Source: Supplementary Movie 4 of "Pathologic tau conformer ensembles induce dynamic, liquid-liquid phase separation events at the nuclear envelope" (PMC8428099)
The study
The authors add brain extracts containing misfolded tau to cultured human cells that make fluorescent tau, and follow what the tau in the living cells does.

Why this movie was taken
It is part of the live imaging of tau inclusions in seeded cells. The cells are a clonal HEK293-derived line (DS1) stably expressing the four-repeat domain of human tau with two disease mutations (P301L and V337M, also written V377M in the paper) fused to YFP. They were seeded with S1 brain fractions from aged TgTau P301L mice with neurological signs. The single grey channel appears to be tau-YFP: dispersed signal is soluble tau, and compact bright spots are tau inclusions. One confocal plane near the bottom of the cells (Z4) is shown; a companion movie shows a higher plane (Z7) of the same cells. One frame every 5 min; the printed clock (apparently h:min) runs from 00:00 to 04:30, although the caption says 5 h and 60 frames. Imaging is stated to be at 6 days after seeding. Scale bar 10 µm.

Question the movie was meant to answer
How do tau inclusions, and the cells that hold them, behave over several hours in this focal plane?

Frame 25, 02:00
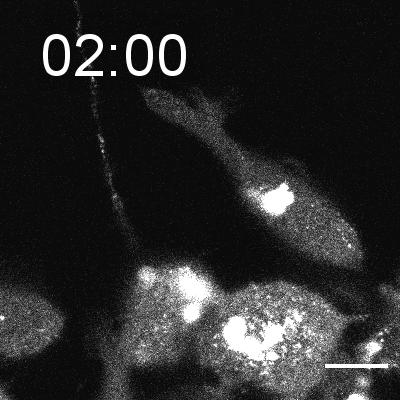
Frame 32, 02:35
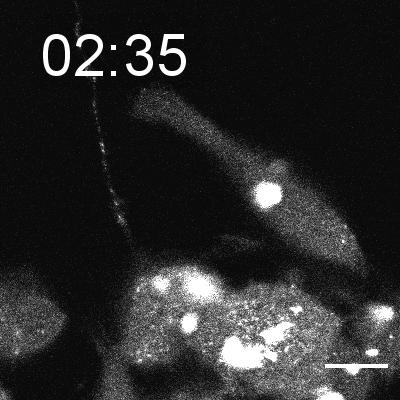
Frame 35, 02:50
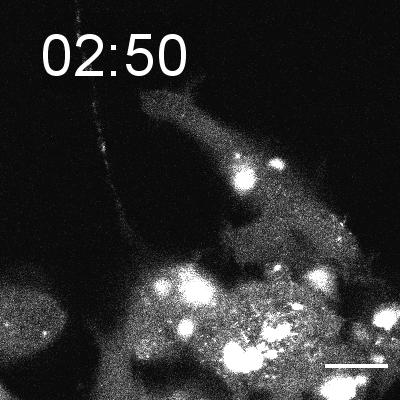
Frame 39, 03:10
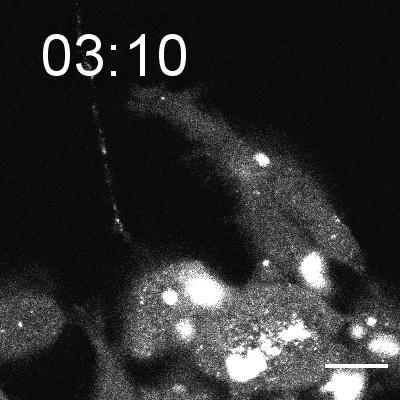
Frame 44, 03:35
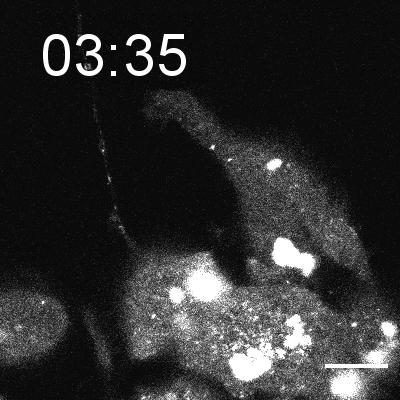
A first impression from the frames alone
The imported inclusion travels inward and docks against the resident large inclusion, and a small spot joins the same chain. Seen: after entry the inclusion moves inward over about two hours, abuts the large inclusion by about 03:55 and looks joined by 04:30. At 04:10 a tiny bright spot sits just beyond it, and by 04:20-04:30 it forms a tail in line with it. Established: misfolded proteins can be carried along microtubules to a juxtanuclear deposit (aggresome). Inference: the cell may sort an incoming aggregate to its existing deposit, which could hide imported seeds among local ones. Chance crowding as the cell rounds is the main alternative.

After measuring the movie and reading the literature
Incoming tau clump meets resident tau clump
In one cell, a clump of tau that entered along a thin thread moved inward over about two and a half hours and ended touching the cell's own large tau clump, an event the authors already mark with arrows and call fusion.

The idea that the cell sorts incoming tau to its own deposit cannot be tested here: there are no microtubule or centrosome markers, no motor inhibition, no photoconversion, and frames are 5 minutes apart. What can be tested is whether the movement and contact are real, and they are, in one event.

An inclusion carried in a bulge on a thin thread enters a cell at about 01:40. Its distance from the large resident inclusion falls from about 12 to 4 µm in the lower plane by 04:20, and similarly in the upper plane. About 33 px are covered in the first 30-35 minutes. The remaining 16-17 px take one to two hours, not distinguishable from undirected steps in the lower plane (p about 0.11) and weakly inward in the upper (p about 0.03). In the upper plane the bodies first touch at about 03:20, show a gap again at frame 44, and stay bridged from 03:55 to the end; the lower plane bridges fully from about 04:10. This supports the reader's timing.

Several measurements count against a sorting process. The cell outline itself shifts by 16-33 px from frame 39 on, exactly when docking occurs, so crowding may have pushed the two together. A second inclusion that started closer to the same resident moved away from 25 to 45 px, which argues against simple shrinkage as the only cause but equally against capture of everything nearby. A smaller fragment did close on the resident. Whether the bodies fuse is unknown: both are saturated and a notch persists. The tail spot is real and bright, yet similar peaks occur in 4 other frames of 35, so its joining could be chance.

Among three independent movies, one is evaluable. In Supplementary Movie 7 an import touches one of several scattered residents, but two frames or so later there are two groups again, so lasting union is not clear. Contact is therefore 2 of 2 evaluable events, contact lasting to the end 1 of 2. Supplementary Movies 8 and 9 are not informative.

The authors report the event: the text says transferred inclusions fused with others and Fig. 1b marks this one at 04:30; Fig. 2 and Supplementary Fig. 2 show droplet fusions generally. Coalescence in DS1 cells is also known. The observation stands, its cause is untested, and the finding is in the source paper.

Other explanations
1) Passive crowding by the moving, rounding cell: about 25%. For: the outline moves by 16-33 px from frame 39 on, the same period as the docking. Against: the early 33 px of approach precedes this (edges steady within about 5-10 px, frames 21-37); the second satellite moves outward meanwhile. 2) Active microtubule (aggresome-type) transport: about 15%. For: early inward run and final apposition. Against: second satellite recedes; dispersed residents in MOESM14; PMC7721367 states tau RD-YFP aggregates in its neuronal line are not in aggresomes. Short motor runs cannot be seen at 5 min/frame. 3) Overlap of focus or saturation giving apparent contact without adhesion: about 5%; two planes 3 µm apart agree at the end, but saturation hides any gap below the blur. Drift is excluded since distances between objects were used.

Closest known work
Nearest: PMC8428099 (source, opened in passages): the same event, called transfer and fusion. Left as new: only the distances, the interrupted contact, the receding satellite and the tail spot, all n=1. PMC7721367 (opened in passages): tau RD-YFP aggregates in nanotubes, coalescence in DS1 cells, no aggresomes in its neuronal line; no docking of an import in passages read. PMC5096005 (opened in passages): tau fibrils move donor to recipient in nanotubes at 2.83 µm/min; docking not in passages read. PMC6322900 (opened in passages): polyglutamine aggresomes in HEK cells start by active transport, grow mainly by diffusion; no intercellular import in passages read. PMC9336677: search listing only, not opened.

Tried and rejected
Automatic tracker lost the inclusion and followed background: discarded for seeded tracking. My earlier statements that lasting contact came by 03:20 and that the cell edge was still until frame 48 were wrong and are replaced. Z4 resident mask is unreliable around frames 25-31. Z7 satellite path length is jitter and not used. Fusion by intensity is impossible because of saturation. In MOESM14, saturation and 10-min frames mean the identity of bodies after contact is not certain. Beads in MOESM16 could not be traced into the cell.

